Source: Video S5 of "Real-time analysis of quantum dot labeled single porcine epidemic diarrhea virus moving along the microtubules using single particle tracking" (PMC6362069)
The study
The authors label porcine epidemic diarrhea virus (PEDV), an enveloped coronavirus of pigs, with quantum dots and follow single particles in living Vero cells, to study how the virus behaves in relation to microtubules in different parts of the host cell.

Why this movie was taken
It is one of a set covering three cell regions (near the cell membrane, the middle cytoplasm, and near the microtubule organizing centre, MTOC). This one is from the near-MTOC region, defined as within 5 µm of the MTOC. Vero cells were transiently transfected to show microtubules with EGFP (green); quantum dots attached to the viral envelope by click chemistry are red. Virus was allowed to attach for 30 min at 4 °C, then cells were imaged by fluorescence microscopy at 37 °C. Single merged-colour panel; a white circle appears to mark the particle of interest. 15 frames, 4 s apart, printed clock 0 to 56 s. No scale is given for the movie.

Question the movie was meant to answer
How does a single virus particle behave near the MTOC over time: does it change position, at what speed, and how does its path relate to the microtubules?

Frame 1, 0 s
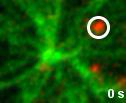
The Vero cell's microtubules converge on its MTOC, here a bright EGFP focus with two adjoining maxima (possibly paired centrosomal sites, though the resolution cannot show this). Thick bundles radiate from it into a dimmer mesh. In interphase cells, minus ends generally gather at the MTOC and plus ends point outward, so dynein carries cargo inward and most kinesins carry it outward. Incoming coronaviruses commonly travel this network inside endosomes, since an enveloped virion must fuse with a membrane before it can release its genome. The quantum dots sit on the PEDV envelope, so they report the envelope, and the compartment holding it, rather than the viral RNA. They also cannot show by themselves whether fusion has occurred.

The circled particle is already in the central cytoplasm but still separated from the MTOC, in a region with only faint microtubule signal and off the bright bundles. It may rest on a thin, unresolved filament or be unattached. Its broad spot could be one virion or several sharing an endosome. Other quantum-dot signals lie beside a bundle and close to the MTOC, so virus probably reaches this zone by several routes. One frame gives no motion; directed runs, pauses or confined jitter will distinguish motor transport from tethering or diffusion.

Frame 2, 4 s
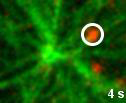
The circled virus has moved inward, its spot now about one-sixth closer to the MTOC. Its heading lies roughly 25° off the straight line to the MTOC, closer to where the MTOC's short arm meets the thick bundle. This is broadly the direction dynein would carry a virus-containing endosome along a microtubule. The neighbouring particle beside the thick bundle barely shifts and the MTOC stays in place, so drift of the whole cell does not explain the step. If the particle began within the study's 5 µm limit, it covered at most about 1 µm, averaging no more than roughly 0.25 µm/s. Dynein cargoes in other cells can run at around 1 µm/s, so this average could hide a short run and a pause.

No bright bundle lies under the path. Slightly more EGFP signal overlaps the particle, perhaps from a thin filament, though it could also be out-of-focus haze. One inward step favours transport but cannot exclude diffusion. The stationary neighbour is probably tethered or paused, showing that being beside a bundle does not ensure movement.

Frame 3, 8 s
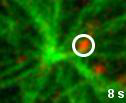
The virus continues inward with a longer step, leaving it about 30% closer to the MTOC than at 4 s. Using the same 5 µm limit, this step spans at most about 1.2 µm, or 0.3 µm/s on average. It keeps nearly the same heading as the first, within about 10°, so the two steps form an almost straight path aimed at the junction of the thick bundle and the MTOC's arm rather than at the MTOC itself. Two long steps on one line make dynein-driven transport of a virus-containing endosome along a single track more likely than free diffusion, though two steps cannot settle it. The MTOC, thick bundle and neighbouring particle shift together slightly the opposite way, so cell drift cannot explain the approach.

No filament is resolved beneath the path. EGFP overlap at the virus's leading edge would fit contact with a microtubule, or simply nearby blur. The quantum-dot spot is stretched roughly along its travel, perhaps from motion during exposure or an elongated endosome. A very faint virus signal now shows just behind the particle, near where it has come from, and another across the MTOC; the origin of neither can be traced.

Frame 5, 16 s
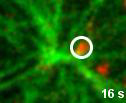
The virus has slowed sharply as it nears the MTOC's short arm, as if its endosome has paused or begun to shuttle back and forth on a short stretch of track. Most of its own movement comes in the first 4 s, toward the point where the arm meets the thick bundle. By 16 s it has barely moved again. Over 8 s it closes only about an eighth of its distance to the MTOC, at most roughly 0.4 µm under the 5 µm limit, and part of that is the network and neighbour shifting toward the outer side.

EGFP overlap has stayed on the particle's arm-facing edge since 8 s, which strengthens the case for contact with a microtubule, though blur from the nearby arm remains possible. A slowdown here would fit crowded, crossing filaments, opposing dynein and kinesin, or tethering; none can be distinguished yet.

Behind the virus, beside the route it came in on, a second virus signal brightens at 12 s into a ring at most about 0.6 µm across, then fades to a faint streak by 16 s. It could be another endosome carrying virus at its rim, or a particle passing through defocus, which also gives rings; material shed by the circled particle is possible but unsupported.

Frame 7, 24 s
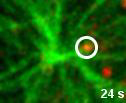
The virus has reversed. Between 16 and 20 s it steps outward by at most about 0.6 µm (0.14 µm/s under the 5 µm limit), about half the length of its longest inward step, and returns close to where it was at 8 s. By 24 s it settles slightly back toward the arm, ending about a fifth farther from the MTOC. Such a reversal would fit kinesin winning over dynein, or release of a stretched tether; PEDV in Vero cells is known to move both ways along microtubules (PMC7872075).

The MTOC and thick bundle barely move, so the virus has shifted relative to the microtubules. The neighbouring particle also moves outward in the same 4 s, but only a little over half as far and at about 45° to the circled virus. Shared cytoplasmic movement or a registration offset could therefore explain part of the step but not all of it. One reversal does not identify a motor.

EGFP overlap on the arm-facing edge fades at 20 s and returns around the particle at 24 s, when the arm seems to reach toward it. A filament in line with the arm also stands out beyond the virus, passing at most about 0.9 µm to its side. Intermittent contact would fit, as would focus changes.

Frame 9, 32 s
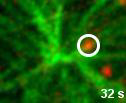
The virus remains held beside the MTOC's short arm, and its endosome makes only a small sideways and slightly outward shift. Most of it comes in the first 4 s, as the particle edges away from the arm, followed by a smaller outward move. The total is at most about 0.2 µm, or roughly 0.03 µm/s under the 5 µm limit, about ten times slower than the fastest inward step. The neighbouring particle moves slightly in a similar direction but less, so part of the shift could be shared and the rest could be jitter.

Such confinement after directed transport would fit loose tethering, unbound cargo in a crowded cytoplasm, or motors pulling against each other. The arm's apparent reach toward the virus at 24 s is not sustained, returning only faintly by 32 s, which weakens the earlier case for stable contact. EGFP still overlaps the particle, but its spot is broader and dimmer, so defocus could explain this. Another virus signal farther out is clear only at 28 s, probably through focus or blinking.

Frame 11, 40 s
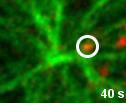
The virus stays confined beside the MTOC's short arm and now edges back toward that arm, in two small steps that get shorter. The movement is at most about 0.2 µm over 8 s (roughly 0.02 µm/s under the 5 µm limit) and largely reverses the previous outward shift. A slow reversal like this fits an endosome that is tethered, or jiggling in crowded cytoplasm, better than sustained transport by dynein or kinesin. EGFP overlap is strongest at 36 s and weaker by 40 s, so stable microtubule contact is still unproven.

The neighbouring virus signal shifts toward the thick bundle and dims in the first 4 s, then holds still. It could have moved, but loss of signal from one member of a close pair, or defocus, would look similar. Farther out, virus signals appear at 36 s. If the brighter one is the same particle at 40 s, it moved mostly sideways at about 0.1 µm/s, showing that some virus remains mobile while the circled particle is held.

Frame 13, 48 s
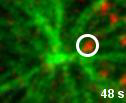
The virus stays held beside the MTOC's short arm, with no renewed inward run. Its endosome shifts by about 0.1 µm at most under the 5 µm limit, no more than its jitter. By 48 s it has lost much of its EGFP overlap without moving away, so visible contact with a microtubule is not needed to keep it here. Tethering to another structure or trapping in crowded cytoplasm becomes more plausible, although the arm's outer end also dims and a focus change could hide a filament. The now elongated quantum-dot spot could be a stretched endosome or two nearby virions. A dim second virus signal lies against the particle's outer side at 44 s and weakens by 48 s.

Farther out, a large virus signal appears at 44 s, and two smaller ones flank that site at 48 s, at most about 1.4 µm apart. A cluster or shared endosome may have separated, but replacement by other particles is equally possible at this sampling. The signal that may have moved sideways earlier edges inward at 44 s and is partly out of view by 48 s, so whether it is still moving cannot be judged.

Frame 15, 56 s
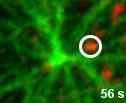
The virus ends the movie still held near the MTOC's short arm, with no renewed inward run. Its endosome shifts outward by at most about 0.3 µm, or 0.03 to 0.04 µm/s under the 5 µm limit. The neighbouring particle moves nearly as far in much the same direction, and the MTOC shifts slightly too, so this is not good evidence for kinesin pulling.

The filament in line with the arm, already visible for much of the movie, is at its clearest at 52 s as it passes beside the virus, but the virus does not run along it and EGFP overlap on the particle stays low. A nearby track is therefore not enough to restart transport; the cargo may lack engaged motors or be tethered. A dim virus signal strengthens against the particle's outer side, perhaps a second endosome arriving or simply coming into focus. Farther out, the two virus signals draw together, perhaps by clustering, though their identities are uncertain.

Overall, the particle roughly halved its distance to the MTOC by 16 s, backed out at 20 s, then lingered and ends about one-third closer than it began. This fits dynein-driven delivery followed by a reversal and confinement, but neither the motor nor fusion is shown.

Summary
Microtubules gather at the MTOC, usually by their minus ends, so dynein can draw cargo inward while most kinesins carry it outward. Incoming PEDV is probably inside endosomes here, as tracking in Vero cells has shown (PMC8092227), although the quantum dots mark only the viral envelope. From 0 to 8 s the circled virus moves inward in two long steps on one nearly straight line, aimed at the junction of the MTOC's short arm and the thick bundle, and closes about 40% of its distance to the MTOC. The network and a neighbouring virus do not share this approach, so dynein-driven transport is the likeliest explanation. The virus slows from 12 s and is closest around 16 s, at about half its starting distance. At 20 s it steps back outward by at most about 0.6 µm, farther than the neighbour and while the microtubules barely move. From then to 56 s it lingers beside the arm, with small shifts partly shared by the MTOC and neighbour, and ends about one-third closer than it began. Tethering, crowding or opposing motors could hold it there; fusion is not shown.

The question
The movie answers partly. Position change is clear: inward movement from 0 to 8 s, slowing by 16 s, a partial reversal at 20 s, then confinement through 56 s without reaching the MTOC. Speed is only bounded. If the particle began within 5 µm, it averaged at most about 0.25 to 0.3 µm/s during the approach, 0.14 µm/s in the reversal and usually 0.02 to 0.04 µm/s later, partly shared drift; 4 s sampling could hide faster runs. The relation to microtubules is least certain. The straight approach suits a single track, but no filament is resolved beneath it, and EGFP overlap comes and goes without matching movement. One particle cannot establish typical behaviour near the MTOC.

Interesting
First, the virus stops short of the MTOC, backs out once and then stays, even though a filament in line with the arm passes beside it from about 20 s onward. Bidirectional and motionless PEDV have both been reported on microtubules in Vero cells (PMC7872075). Its endosome may have lost active motors or become tethered. I am fairly sure of the arrest, not its cause. Faster 3D tracking with endosome markers, plus dynein inhibition or actin disruption, would help separate these.

Second, a faint virus signal stays beside the MTOC throughout and shifts with the network. Virus-containing compartments may collect there, as late endosomes do in many cells. Confidence is low, because EGFP bleed-through or different particles could contribute. PEDV fusion has been placed mainly in late endosomes (PMC8092227), so Z-stacks with Rab7 and a centrosome marker, with an envelope–content fusion reporter, would test residence and fusion.

Third, the MTOC shows two maxima from 0 to 8 s and again at 32 s, but one compact focus at 56 s. Paired centrosomal sites may tilt or move together. Confidence is low, since focus could do this and one maximum may belong to the arm. Centrin or pericentrin imaging in 3D would tell.

